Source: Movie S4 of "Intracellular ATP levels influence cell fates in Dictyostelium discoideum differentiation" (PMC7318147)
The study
The authors measure ATP in cells of this social amoeba, which gathers into a multicellular body on starvation and forms stalk cells and spores. They use fluorescent ATP sensors, cell sorting and inhibitors of ATP production to ask whether ATP is related to cell fate.

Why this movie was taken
To follow individual cells with different ATP levels during late development, from the mound phase to the slug phase, on agar. A few cells (1-5%) expressing the ATP sensor DicMaLionG (green, brighter when ATP is higher) are mixed with unlabelled wild-type Ax2 cells. Single panel: bright-field (grey) merged with fluorescence. Coloured markers and trajectories come from Imaris tracking; their colour gives sensor intensity at each time point (red high, blue and green low). The meaning of the white squares and grid is not stated. Z-stacks were taken every 3 min with a 20× objective; clock in hours:minutes, 00:00 to 02:27. Scale bar 100 µm.

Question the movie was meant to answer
Where do cells with different ATP levels move and end up in the multicellular body, and does their sensor signal change?

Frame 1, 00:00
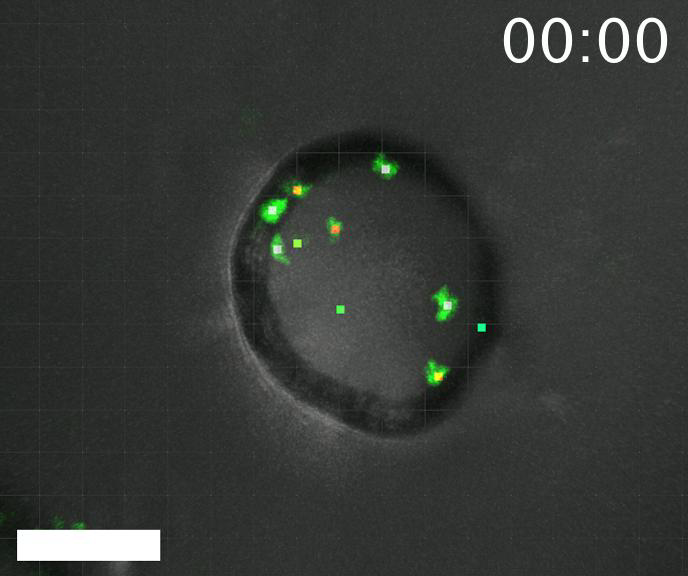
The system is a starved Dictyostelium aggregate at the mound stage, a compact body roughly 200 µm across built from amoebae that gathered by chemotaxis to cAMP. From other work, cells in a mound keep crawling, guided by cAMP signals and held together by adhesion, while prestalk and prespore cells arise intermingled and then sort. Prestalk cells collect into a tip, which organises the mound into a slug, with prestalk cells in front and prespore cells behind. Crawling and sorting consume ATP, so the experiment asks whether a cell's ATP level goes with its destination, and whether that level is stable.

Here the mound is still rounded and slightly oval, with no obvious tip or slug axis in this view. Most of its cells are unlabelled Ax2, and the few DicMaLionG cells are scattered, mostly toward the periphery, with several clustered along one side. Their irregular, lobed outlines fit motile amoebae. Tracked cells already differ: some give strong sensor signal, while others with low-intensity markers show almost none. That suggests unequal ATP before any visible axis, although sensor expression and depth in the mound could also alter brightness. No movement or fate can be read yet.

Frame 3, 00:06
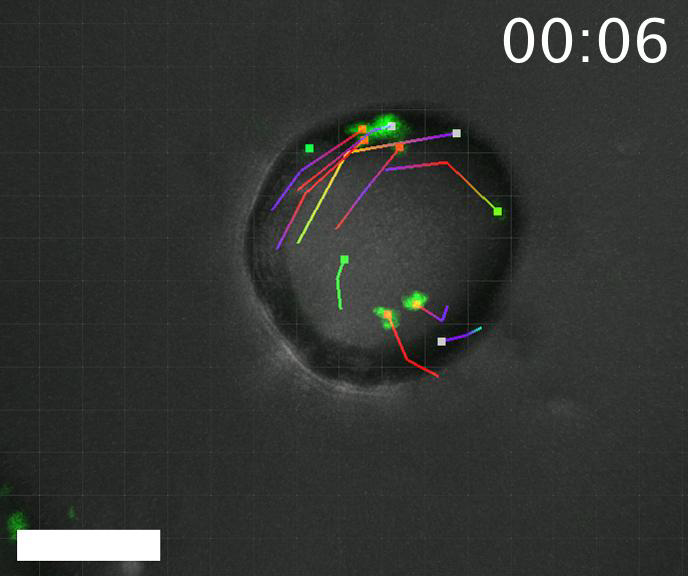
The mound's cells are circulating together: labelled cells on opposite flanks follow the same clockwise turn, most rim cells covering roughly 75-100 µm in six minutes, or 12-17 µm/min, while the low-signal cell near the centre moves far less. One faint track spans about 150 µm, fast enough that it may join two neighbouring cells. The mound also shifts by about 25 µm and rounds up, which contributes to these displacements but cannot explain the opposite directions. In other work, rotating cAMP waves have been imaged in loose mounds [PMC6345914], and mound cells in contact turn together at about 11-15 µm/min [PMC9623536]. Crawling guided by both is a likely cause here, though no cAMP is imaged.

Cells with strong and weak sensor signal share this circulation, so there is no sign yet of sorting by ATP. Two strongly labelled cells keep their signal as they turn inward from the rim, whereas the cell that rounds the far edge fades almost completely. Its ATP may have fallen, but moving deeper into light-scattering tissue could dim it just as quickly. No tip is visible.

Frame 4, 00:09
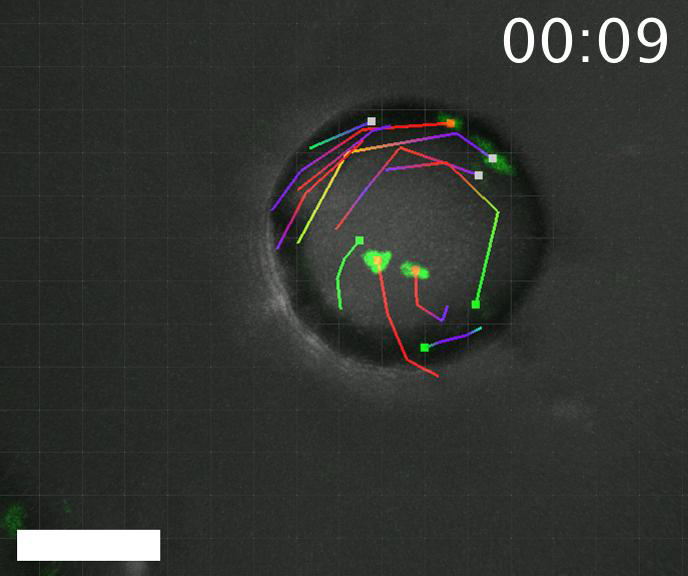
The mound keeps rotating clockwise, and the whole body also slides about 15-20 µm sideways. Several peripheral cells cover roughly 60 µm in these three minutes, about 20 µm/min, which is plausible for amoebae crawling within a mound and carried along by their neighbours. On the opposite flank, a cell still moves the other way, against the slide, so the rotation is real.

The two strongly labelled inner cells follow a different course. They advance about 25-40 µm toward the middle and keep bright DicMaLionG signal, perhaps the start of sorting, although the weakly labelled cell beside them takes a similarly curved, shorter path.

The bright group at the rim dims as it rounds the same edge where an earlier cell faded. Repeated loss in one sector favours depth or light scattering over a drop in each cell's ATP, but the earlier cell stays dim after passing it, so an ATP fall is not excluded. No tip is visible.

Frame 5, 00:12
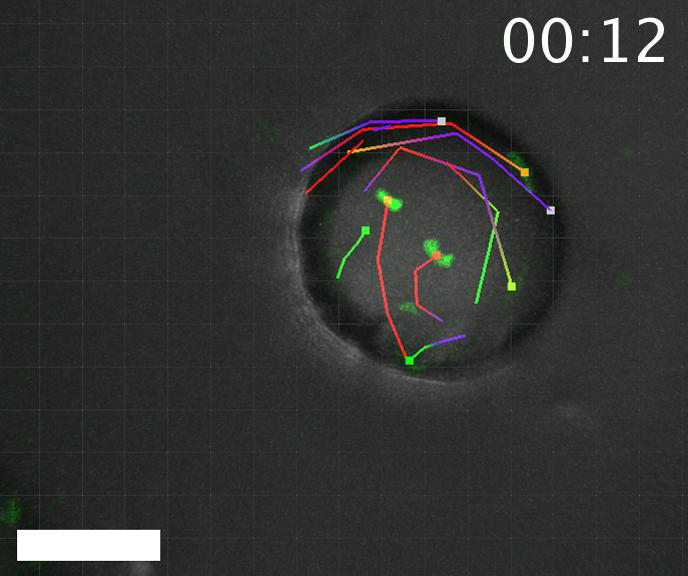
The mound's cells keep circulating clockwise while the whole body slides another 12-19 µm, so each track combines crawling with transport. Rim cells cover roughly 50-80 µm in three minutes. A low-signal cell on the opposite flank moves about 14 µm against the slide, confirming rotation.

The two strongly labelled inner cells now part. One travels about 43 µm past the middle toward the far rim, which weakens my earlier suggestion that both were beginning to sort inward: it looks more like circulation on a tighter path. The other changes to a two-lobed outline but stays near the rotation centre, and most of its displacement matches the mound's slide. Both keep strong DicMaLionG signal, so high signal does not yet predict one route.

Another rim-side cell falls to low intensity in the sector where others faded, again favouring position or depth over independent ATP losses. A faint untracked cell appears inside, perhaps through similar vertical movement. No tip is visible.

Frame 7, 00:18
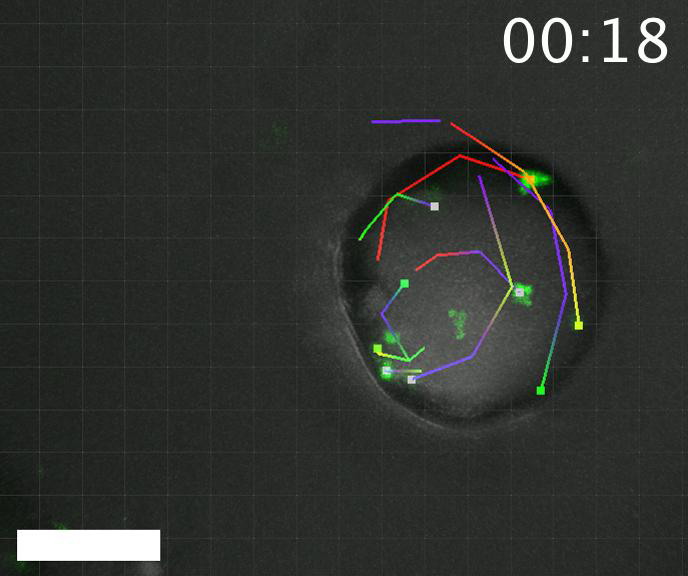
The mound's cells keep circulating clockwise as the body slides roughly 30 µm over the agar in six minutes. Flank cells cover about 115-125 µm partly with that slide, while a low-signal cell passing around the opposite side travels nearly 100 µm, largely across or against it. Rotation and translocation therefore continue together.

The strongly labelled cell that headed outward now travels about 110 µm along the rim, ending in an elongated outline typical of a crawling amoeba. It stays bright, but it has only reached the start of the sector where others faded, so it does not yet test whether position dims cells. The cell I placed near the rotation centre moves outward, so its stay there was transient; its fluorescence stays nearly constant on the way, although its marker turns white, so the marker change is no evidence of an ATP fall.

Labelled cells become visible on the trailing flank, probably carried into view, but I cannot match them to those that faded. High- and low-signal cells still share the circulation, with no tip or sorted zone visible.

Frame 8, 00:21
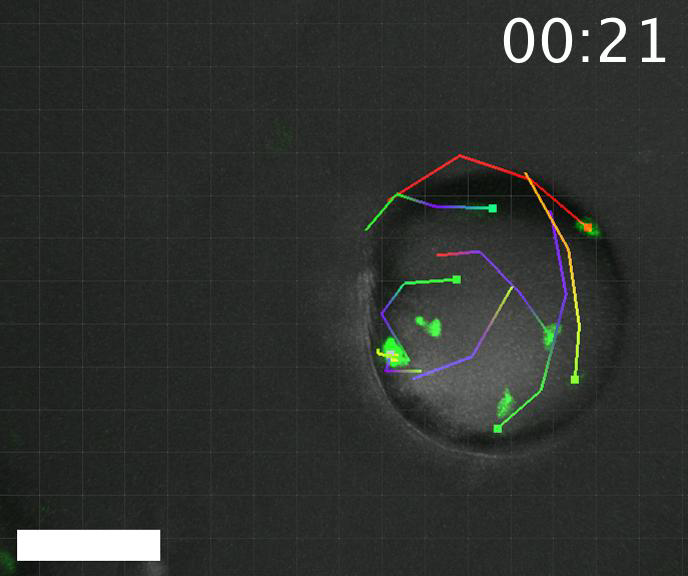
The mound is still rotating clockwise as it migrates, now sliding about 22 µm over the agar in three minutes. The strongly labelled rim cell travels about 50 µm, partly with that slide. A weaker cell turning round the far edge covers about 40 µm, partly against it, so circulation still contributes.

The strong rim cell has now entered the sector where others faded, and its visible fluorescence falls by about a third although its marker stays high. Its position or depth is therefore a likelier cause than an ATP fall. The cell that left the rotation centre shows the opposite mismatch: its track is drawn as low signal, yet its fluorescence is unchanged as it moves outward. Markers and visible signal do not always agree, so neither alone can be read as ATP.

On the trailing flank, two tracked cells converge into one bright patch, so overlap probably adds to its brightness. Bright untracked cells inside were probably carried by the same flow, but I cannot identify them with earlier ones. No tip or sorting by signal is visible.

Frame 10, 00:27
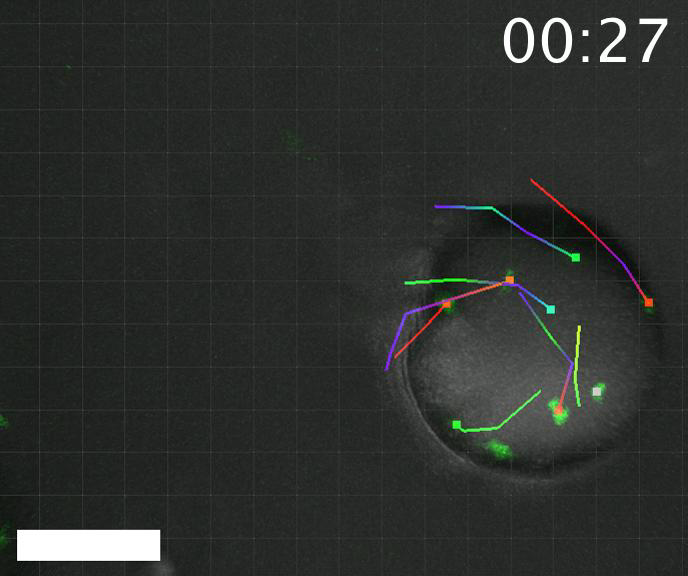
The mound keeps rotating clockwise, while its slide eases to about 31 µm in six minutes. The strong rim cell and two weaker cells on the same arc cover about 65-70 µm, roughly half of it from the slide. A weak cell on the opposite flank moves nearly 30 µm against the slide, so circulation persists.

The bright trailing patch separates into distinct cells that move up and inward, supporting overlap as part of its brightness. One track jumps about 75 µm in three minutes, possibly because it switched to the untracked neighbour.

The strong rim cell has now lost most of its visible fluorescence, down to roughly 15% of its 00:18 level, in the same far-flank sector where earlier cells faded, yet its marker is still high. Repeated loss in one place without a matching fall in the marker points to depth or scattering rather than ATP. The cell that left the rotation centre fluoresces and is again strongly marked. Both cells carried white squares at 00:24 while visibly fluorescing, so the squares may be missing measurements. High-signal cells remain dispersed, with no tip visible.

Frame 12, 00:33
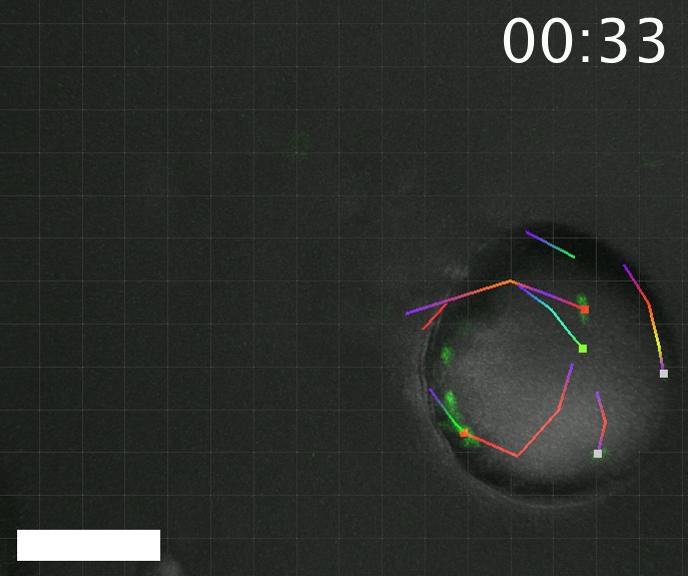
The mound's cells keep turning clockwise while the body's slide eases to about 20 µm in six minutes. Crawling therefore accounts for more of each track: the strongest tracked cell sweeps about 80 µm around the trailing rim, roughly 14 µm/min, much of it against the slide, and its sensor signal stays high. An untracked bright cell runs ahead on the same arc, so the two end up nearly end to end. Adhesion may help file neighbours along such paths, but one shared flow would also bring them together.

An inner cell clarifies the marker dips. It visibly fluoresced while its marker was white at 00:30, then regained a high-intensity marker, supporting missing measurement rather than an ATP crash. The outer rim cell's fluorescence does fade, but depth or scattering could explain that.

Several bright cells now lie along the trailing flank, yet another remains inside on the opposite side. They probably arrived by circulation; no tip or stable sorting is visible.

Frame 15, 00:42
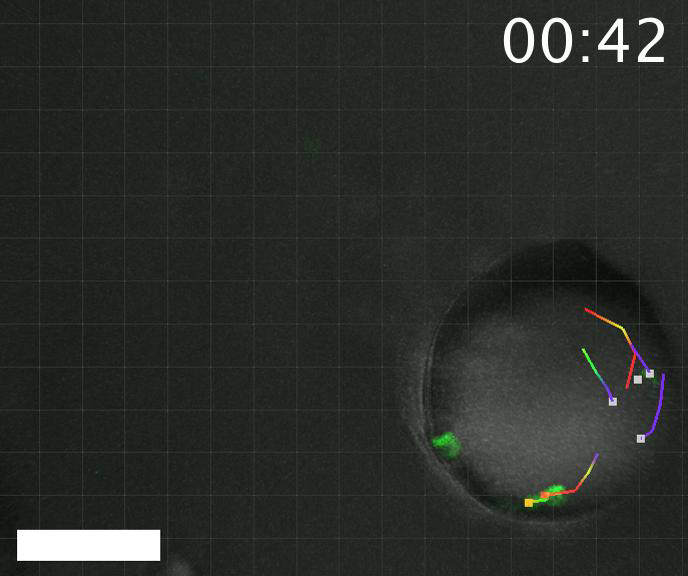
The mound has almost stopped sliding, only about 12 µm in nine minutes, while its cells keep turning clockwise. Four tracked cells cover roughly 40-65 µm, about 5-7 µm/min, well below the 14 µm/min reported for one rim cell earlier. Circulation may be easing, although different cells are being compared and less transport now adds to some tracks.

DicMaLionG signal changes with place around the circuit. The cell that curves down toward the lower rim brightens, as does the weaker neighbour tracked ahead of it, while cells on the flank behind them fade. Shared position or depth explains this more simply than coordinated ATP swings, but real changes remain possible. Most of the bright trailing group vanishes within three minutes, including the strongest tracked cell, probably by leaving the visible depth.

White markers now persist on genuinely faint cells, so my missing-measurement reading is less secure. The upper edge becomes slightly angular, possibly an early tip, but no sorting is evident.

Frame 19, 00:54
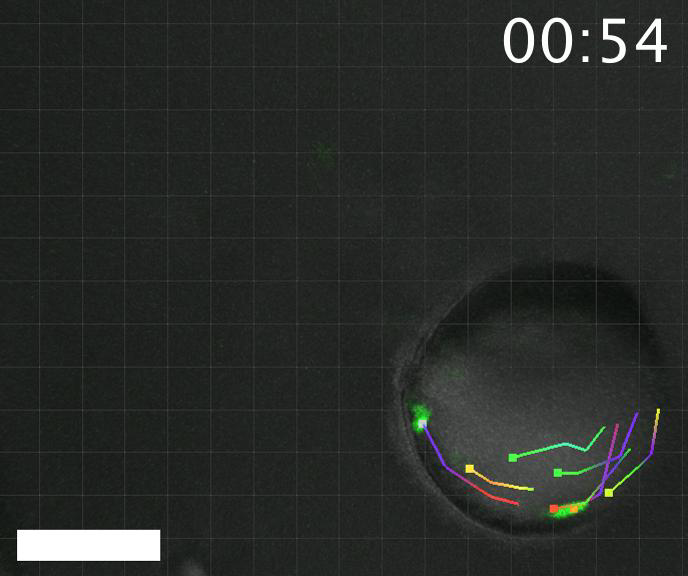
The mound's cells keep circulating clockwise while the body stops sliding the way it did and creeps back about 17 µm over the agar in twelve minutes, toward its former trailing flank. The strongly labelled cell at the lower rim covers roughly 19 µm every three minutes at first, then about 35-40 µm, or 12 µm/min, so my suggestion that circulation was easing no longer holds for this cell. Weaker inner cells follow shorter arcs, as expected nearer a rotation centre.

Two cells that were faint on the flank become bright as they enter the lower rim, where others brightened earlier. This repeated gain favours depth or optical position over independent ATP rises. Position is not everything, however: an untracked cell on the opposite flank fades within six to nine minutes, yet the tracked cell that follows it there stays bright.

White markers now sit on visibly bright cells, again favouring missing measurement over low ATP. The angular upper edge has rounded off, so it was probably not an early tip, and no sorting is evident.

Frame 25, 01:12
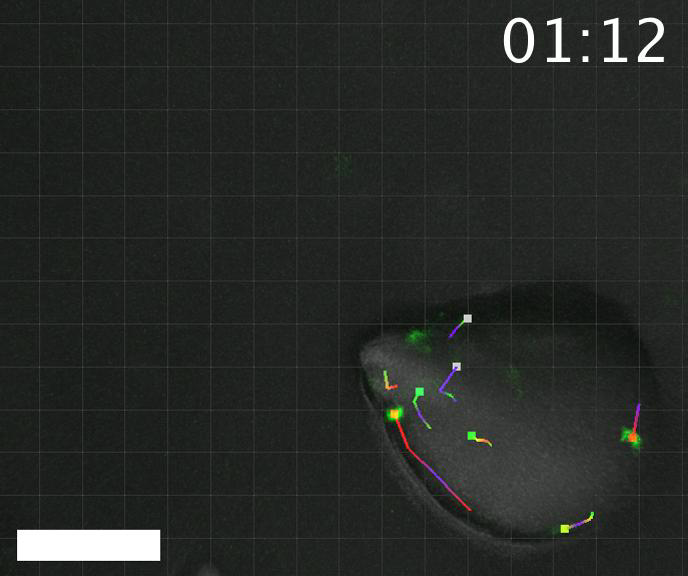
The mound is now breaking its symmetry: a tip grows from the former trailing flank, first a blunt bulge and then a sharp, nipple-like point, advancing about 45 µm over the agar while the opposite edge follows by only about 20 µm. The body is therefore elongating as well as shifting. In other Dictyostelium mounds, sorted prestalk cells build such a tip, and in slugs cAMP waves start there and travel backward [PMC6478855]; neither is labelled here.

Circulation continues alongside this, with a bright cell on the far flank still moving clockwise. The strong rim cell reaches the tip's side, nearly stalls, then fades and loses its marker. Another follows the rim to the tip base at about 10 µm/min, its signal high. Weak inner cells also approach, but two then turn back into the body, and one passes along the upper flank. That fits high-ATP cells favouring the tip, but few are tracked, and these strong cells arrive along the rim rather than by the centripetal path reported for ATP-rich cells in other mounds [PMC9623536].

The follower dimmed at the lower rim before rebrightening, so position alone does not set brightness as simply as I suggested.

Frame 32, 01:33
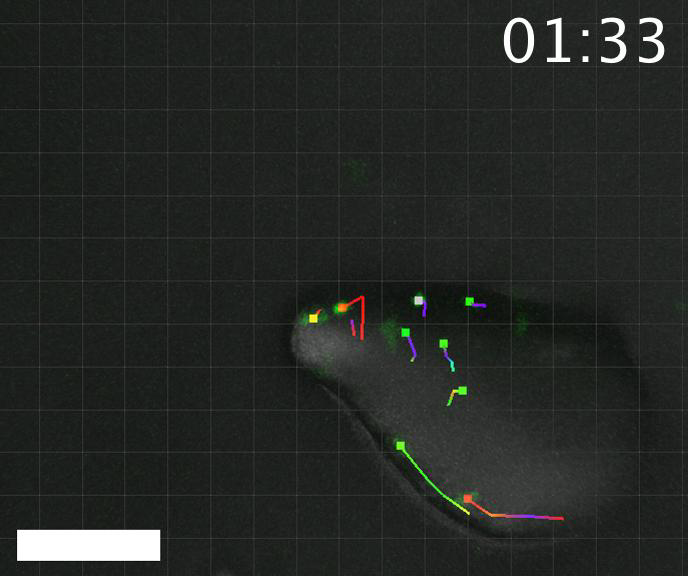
The mound is becoming a slug-like body: the tip advances about 60 µm over the agar in 21 minutes and broadens into a rounded finger with a neck, while the rear follows by only about 15 µm. The strong rim follower moves from the tip base into the tip, where its track ends at 01:24. The earlier strong cell was not lost, as I had implied: its track resumes inside the tip, rebrightens beside the follower, then crosses to the tip's upper side by 01:27 at about 11 µm/min. Because three markers share one bright patch at 01:24, which cell crosses is uncertain.

By 01:24 several strongly marked cells cluster in the tip, and two remain at its upper side, whereas most weak inner cells lag near the neck and drift only about 2 µm/min. This strengthens the link between high DicMaLionG signal and the tip, where prestalk cells gather in other slugs, though fate is unlabelled here. Tip fluorescence nearly vanishes at 01:30 and then partly returns, so depth probably still affects brightness.

Rotation persists in the rear. A strong cell rounds the lower rim at about 7 µm/min behind a weakening one, so both types still use this route toward the tip.

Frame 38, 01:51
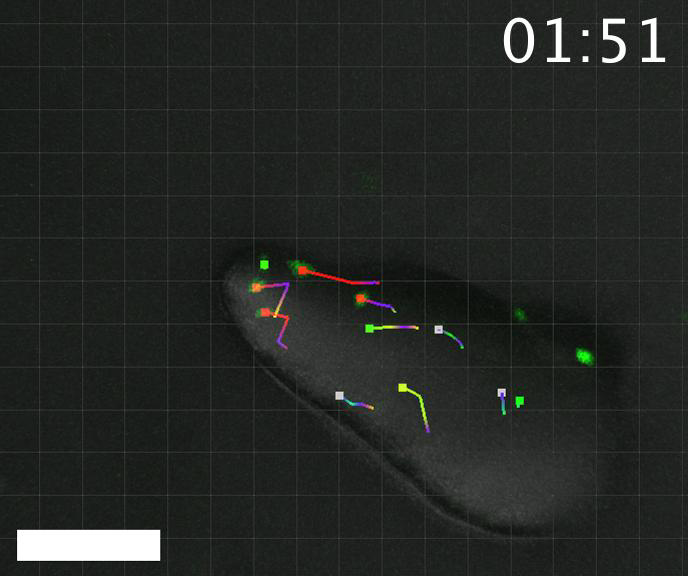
The mound is turning into a slug: the tip advances about 75 µm over the agar in 18 minutes, faster toward the end, while the rear follows by only about 20 µm, and the neck fills out into a tapered front. Most tracked cells now stream forward. A strong cell on the upper flank covers about 55 µm in the last six minutes, gaining on the tip, though its track may have swapped neighbours.

High DicMaLionG signal stays concentrated at the front, but cells there fade, rebrighten and zigzag across the tip. In other slugs prestalk cells rotate in the front while prespore cells move straight [PMC6345914]; these tracks could instead mix identities.

The strong rim cell I described as heading for the tip dims by 01:39, leaves the rim and ends mid-body beside weak cells. An inner track gains signal near the front, so signal is not fixed. A bright untracked cell on the upper rear flank drifts backward at about 3 µm/min, suggesting residual clockwise rotation and showing that high signal is not confined to the tip.

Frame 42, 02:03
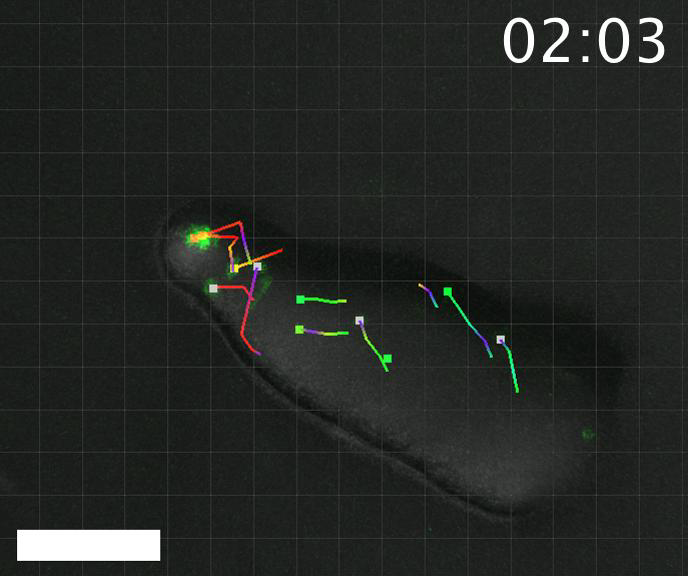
The young slug is extending its front faster than its rear follows: the tip advances about 58 µm over the agar in 12 minutes and bulges as a rounded head, while the rear edge moves perhaps 10-15 µm. Sensor-rich cells again gather in the tip. One cell there rises from low to high signal by 02:00, then meets a strong neighbour, so overlap may brighten the final patch.

Body cells keep pace with one another at about 3.5-4.5 µm/min but stay behind the neck. The strong one among them falls to low signal, so signal still changes in both directions. Tip tracks zigzag, one leaping about 66 µm in three minutes and later crossing back, which could be prestalk-type rotation or swapped identities.

Weak rear cells climb obliquely toward the upper flank while the bright untracked cell descends around the rear rim, fading. This supports residual clockwise rotation. Its fading leaves bright signal confined to the front, though depth could explain the loss.

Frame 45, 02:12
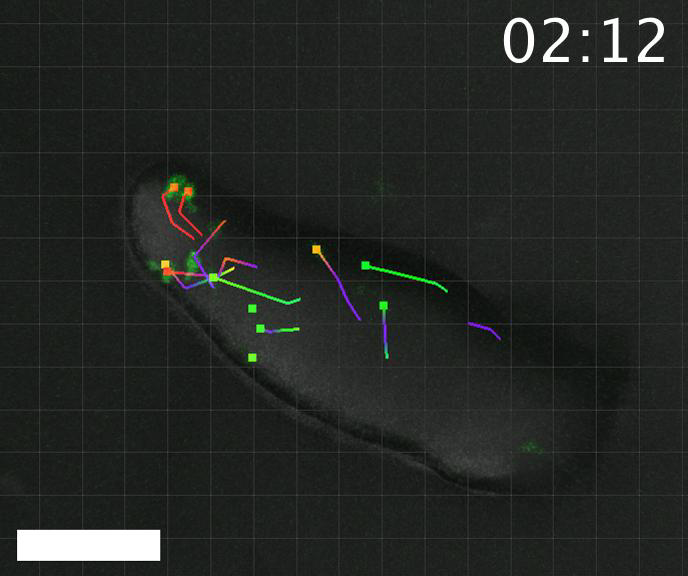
The young slug now moves as a more coherent body: the tip advances about 44 µm over the agar in nine minutes, and the lower rear margin follows by roughly 25 µm, so less of the advance is pure stretching. The merged tip patch resolves into two sensor-rich cells that travel side by side with the tip, then slip toward its upper flank.

Other tip tracks cross in opposite directions, one toward the upper side and two toward the lower. In a projection of a z-stack, prestalk cells rotating around the tip's axis would look like this, although some jumps may still be identity swaps, including a low-signal body track that leaps about 55 µm forward.

Weak body cells climb obliquely or move forward at about 3-7 µm/min. One gains a high-intensity marker without obvious fluorescence, so its ATP rise is doubtful. The rear cell rebrightens only in part at 02:09, to about a quarter of its earlier peak, and rounds forward at about 5 µm/min, so its fading was not a lasting loss.

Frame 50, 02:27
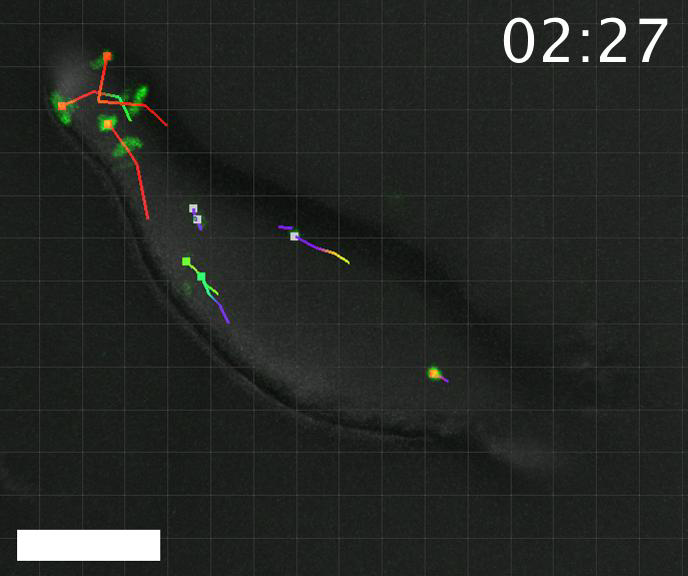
The young slug is migrating with a clearer front-to-back pattern. The tip advances roughly 110-115 µm over the agar in 15 minutes, about 7.5 µm/min, while the rear draws into a thin tail. Five or so sensor-rich patches occupy the front 75 µm, and the lower-flank tip cell keeps pace. Weak body cells advance at about 4-5 µm/min, and two faint ones near the neck barely move after 02:18, so they fall behind, though such dim objects are hard to track.

Tip cells elongate across the neck around 02:21 and others cross the apex, which supports prestalk-type rotation about the slug's axis. Two tip tracks drop to low signal and recover within minutes, more likely through depth or tracking than ATP swings.

The rear cell disappears, then a probably identical cell reappears about 50 µm farther forward by 02:24, where its earlier pace of about 5 µm/min would have carried it, and is strongly marked at 02:27. High DicMaLionG signal is therefore enriched in the presumptive prestalk front but not exclusive to it. Final stalk or spore fate remains unseen.

